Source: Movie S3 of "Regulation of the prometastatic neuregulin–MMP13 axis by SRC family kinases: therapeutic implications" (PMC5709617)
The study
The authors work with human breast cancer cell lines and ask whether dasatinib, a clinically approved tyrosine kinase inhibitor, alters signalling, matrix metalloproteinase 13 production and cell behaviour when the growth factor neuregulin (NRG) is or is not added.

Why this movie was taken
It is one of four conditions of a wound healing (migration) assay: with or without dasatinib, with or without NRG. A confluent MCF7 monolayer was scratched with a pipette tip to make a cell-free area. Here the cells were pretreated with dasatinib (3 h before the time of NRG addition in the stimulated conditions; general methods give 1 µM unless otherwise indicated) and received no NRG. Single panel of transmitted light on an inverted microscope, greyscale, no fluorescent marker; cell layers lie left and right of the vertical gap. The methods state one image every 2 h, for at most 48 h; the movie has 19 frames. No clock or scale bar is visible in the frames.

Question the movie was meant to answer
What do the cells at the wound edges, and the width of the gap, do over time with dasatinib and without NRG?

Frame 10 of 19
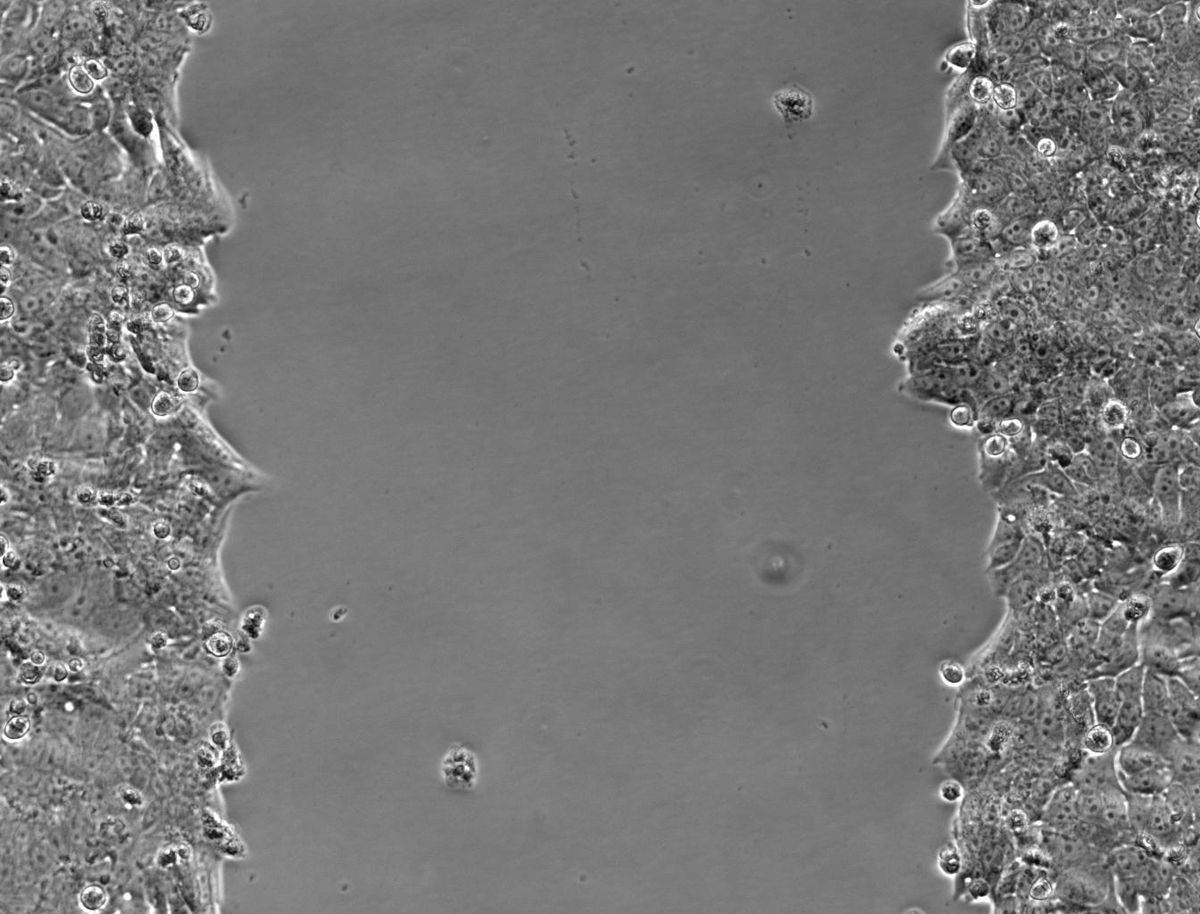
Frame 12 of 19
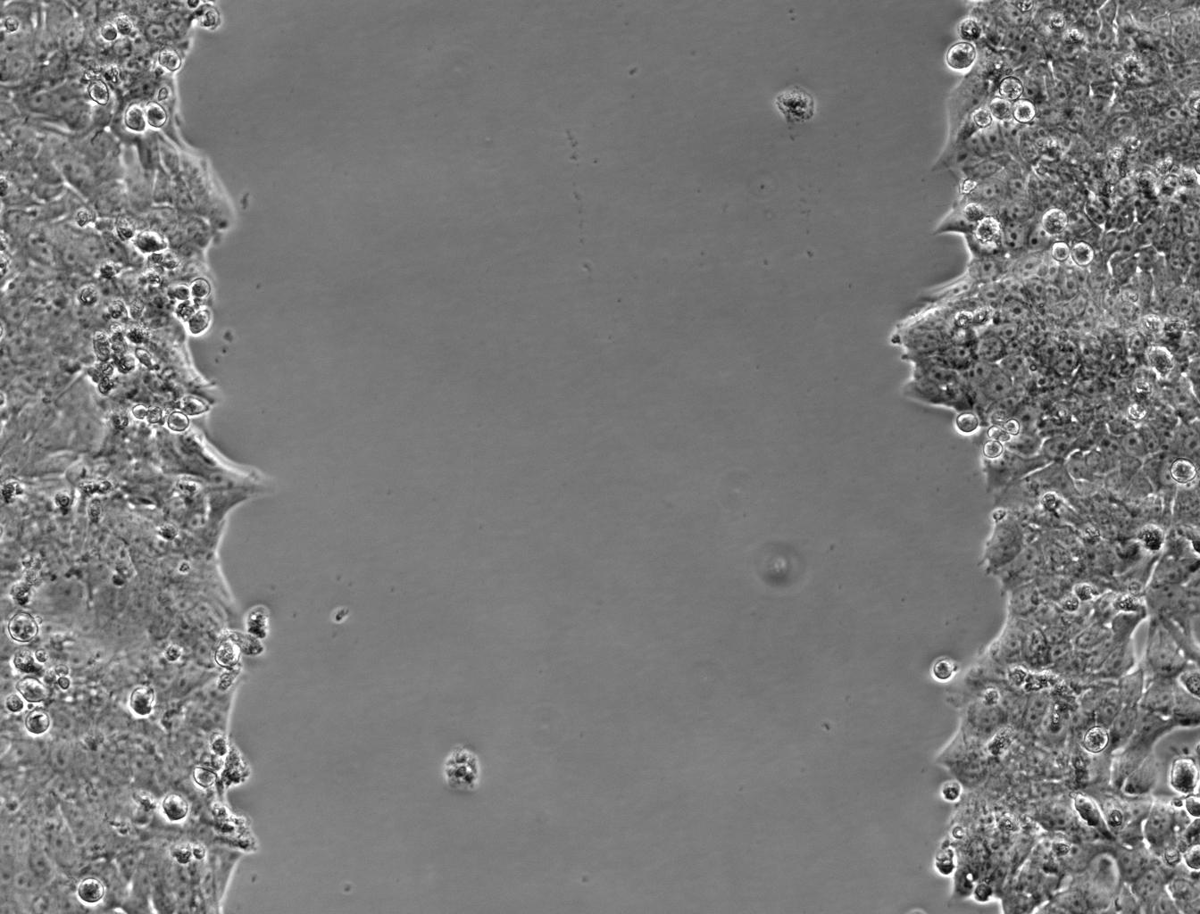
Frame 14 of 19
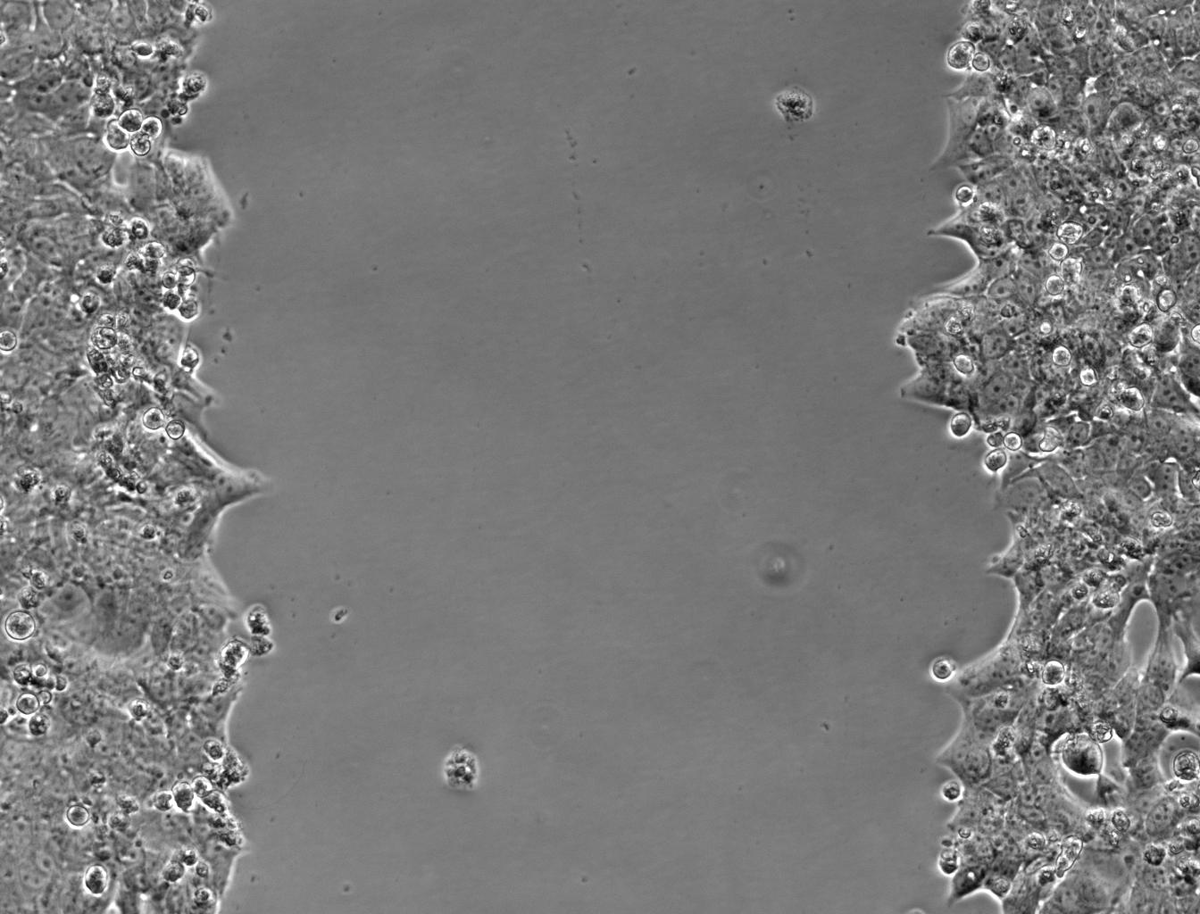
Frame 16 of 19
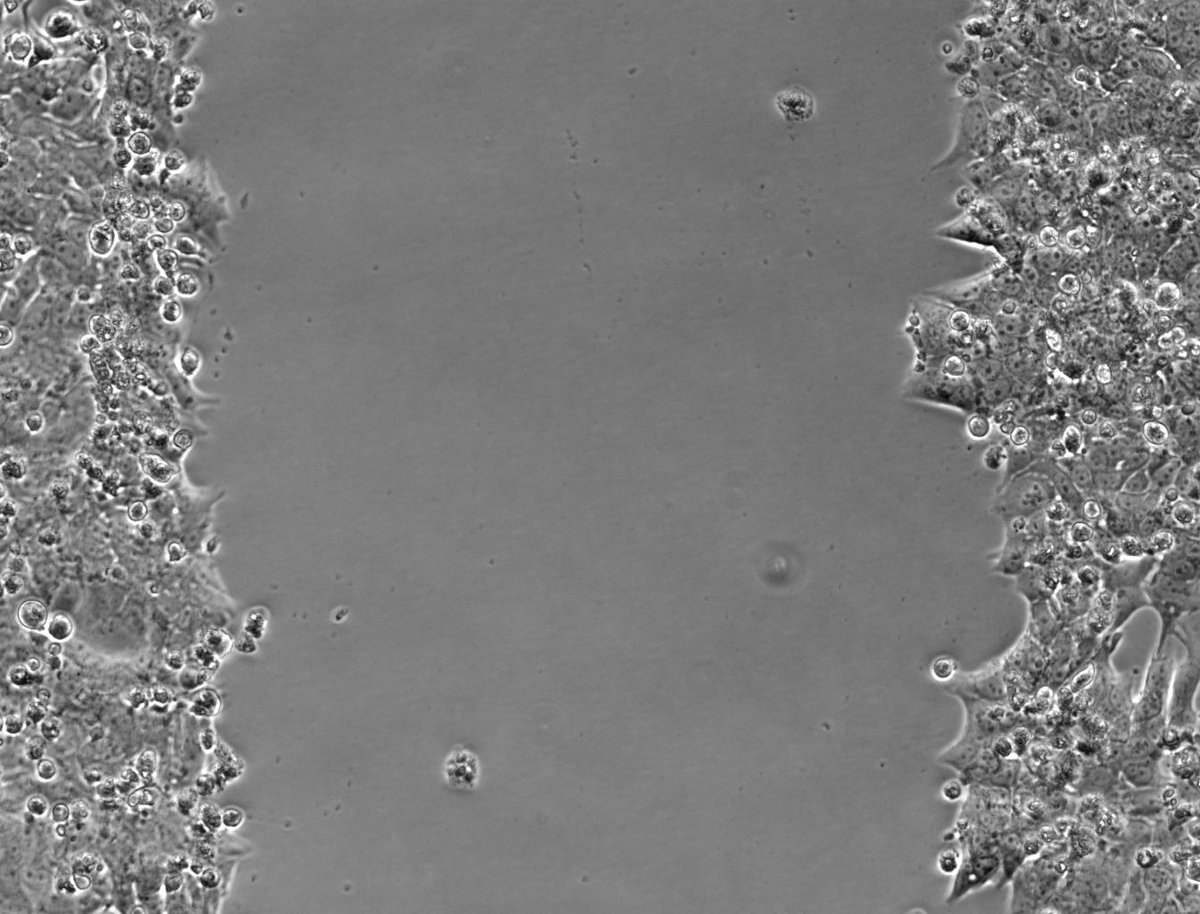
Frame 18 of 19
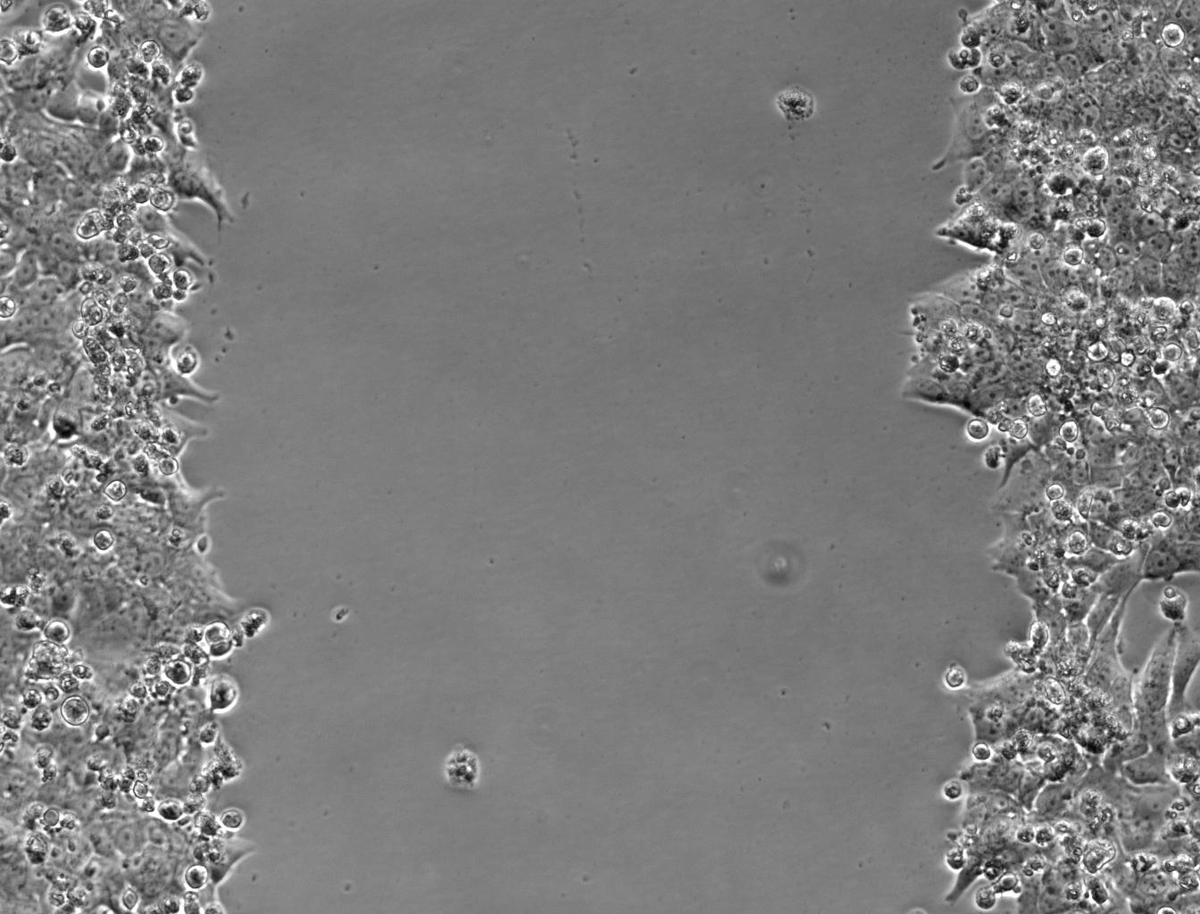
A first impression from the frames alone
Late, progressive build-up of round refractile cells under dasatinib without neuregulin. Seen: round bright cells are sparse in about frames 5-8, increase from about frame 9 and crowd both sheets by frames 17-19. The notes report no comparable build-up in the drug-free unstimulated wound. The delay of many nominal hours does not fit an immediate block of kinase-dependent motility. It suggests a second, slower effect such as loss of adhesion, detached but living cells, mitotic arrest or death. Because it overlaps the retreat of the edge, the final stall cannot be read purely as blocked migration. Which of these states the cells are in is inference.

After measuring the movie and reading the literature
Drug-treated cancer cell sheets round up late
In both films of breast cancer cell sheets given dasatinib, many round, bright bodies build up from about halfway through, far more than in the two films without the drug; whether these cells are dying was not tested, and wound closure had already been slowed before they appeared.

First, what could not be tested: no viability, caspase, mitosis or replating data exist, and there is one field per condition. Death and mechanism are inference.

The late build-up is there. Early on the two MCF7 sheets are mostly flat, apart from rounded cells left by the scratch. From about frame 9, nominally 16 h after the first image, bright-ringed round bodies accumulate, at the margin and later in the lobe's interior. In shuffled tiles the count went from 3 bodies in 4 early tiles (frames 3, 7) to 38 in 4 late tiles (frames 15, 19). Bright texture is flat over frames 3-8 and steps up at frame 9.

It follows the drug in this small set. The other dasatinib film, with NRG, goes from 2 to 71, with a texture step at frames 8-9. The drug-free films go from 3 to 5 and 1 to 5. This contrast is not absolute: outside the tiles S1 gains local groups of round cells from about frame 10, and S2 some scattered ones. Two automatic detectors rose in every movie, at least as much without drug; their overlays were poor, so the contrast rests on my own count.

What are the bodies? By eye they are granular, of mixed sizes, clustered and accompanied by fragments; holes open in the sheets; flat nucleated cells remain among them. Settling debris should have crowded the bare gap, which shows only a few more objects. Mitotic arrest does not fit the fragments. I infer rounding with loss of adhesion, followed in many cells by death, about 60% likely. Living rounded cells are the main rival, and a dish or vehicle difference is not excluded.

The reader's warning about the wound needs a correction. At frame 8 the S3 gap was 0.99 of its start and the untreated gap 0.80, so the block came first. The later S3 widening is small (0.986 to 1.010), and S4 narrows overall to 0.918. SRC or YES knockdown also slows closure (Fig. 6B). The motility effect stands; the 30 h endpoint is also taken from altered sheets.

The passages searched do not report this. Fig. 5B shows the fields and plots area only; Fig. 5A lacks dasatinib without NRG. PMC2713704 found only slight MCF7 viability loss and no sub-G1 rise with dasatinib, which fits a modest effect or argues against strong killing. Dasatinib toxicity is known in kind; what remains new is the timing and extent in these two confluent MCF7 fields. Vehicle replicates, a death dye and replating would settle it.

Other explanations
Shares are judgements on the main cause or state.
1. Rounded, weakly attached but living cells (Src/FAK inhibition): fits intact bright rings and holes; fragments and small bodies argue that many go further. About 25%. Needs replating.
2. Mitotic rounding/arrest: a few large single or paired bodies may be mitoses; mixed small sizes and fragments argue against, and PMC2713704 saw no MCF7 cell-cycle shift. About 4%.
3. Debris or cells settling from elsewhere: would be expected on the bare gap too, over half the field. Gap objects rose 7 to 12 (S3), 5 to 15 (S4), 19 to 40 (S1, no drug). The rise in S3/S4 goes slightly for this rival, but the measure counts specks and the S1 rise is largest; the gaps viewed show no crowd of round bodies. Short-range movement of shed cells on the sheet is not excluded. About 4%.
4. Dish, medium or vehicle effect: not excluded. One field per condition, simultaneous imaging and vehicle for these wells not documented. S1's late groups of round cells show that ageing of the culture contributes something. About 12%.
5. Crowding extrusion because blocked sheets cannot spread: could contribute; would make the effect secondary to the motility block. About 8%.
6. Focus change: does not make discrete ringed bodies in two drug fields and not comparably in others. Rejected.

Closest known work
Nearest, opened in passages: PMC2713704. Same drug and MCF7: slight fall in trypan-blue viability at 48 h, IC50 12.3 uM (MTT) or 0.99 uM (72 h count), no sub-G1 rise or cell-cycle change in MCF7, only minor shape change at 100 nM; rounding/contraction and failed scratch closure in MDA-MB-231. Left as new: a late, sheet-wide rise of round bodies in confluent scratched MCF7 at about 1 uM, with and without NRG. It partly contradicts strong killing.
PMC4911087 (opened passages): wild-type MCF7 proliferation not reduced by dasatinib with E2; no rounding in passages read.
PMC2967550 (opened passages): G1-S block with slight apoptosis in basal B lines.
PMC5387130 (listing only): dasatinib opens endothelial layers through RhoA-ROCK within minutes; different cell, faster.
PMC8419177 (listing only): 10 uM dasatinib causes apoptosis in oral cancer cells.

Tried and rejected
Ring-template detector and radial voting (a check gave no output, a check ran): both rose at least as much in S1 and S2 as in drug movies; overlays showed missed round cells and false hits on flat sheet, so discarded; values are given in the details. Rounding as the cause of the failure to close: rejected for S3, because closure had stalled before it. Rounding as cause of edge retreat: not consistent, S4 narrows overall. NRG making it worse: S4 exceeds S3 in late tiles (71 v 38), but one field each and S4 looks denser at the start; not claimed. Strict absence in drug-free wounds: withdrawn.

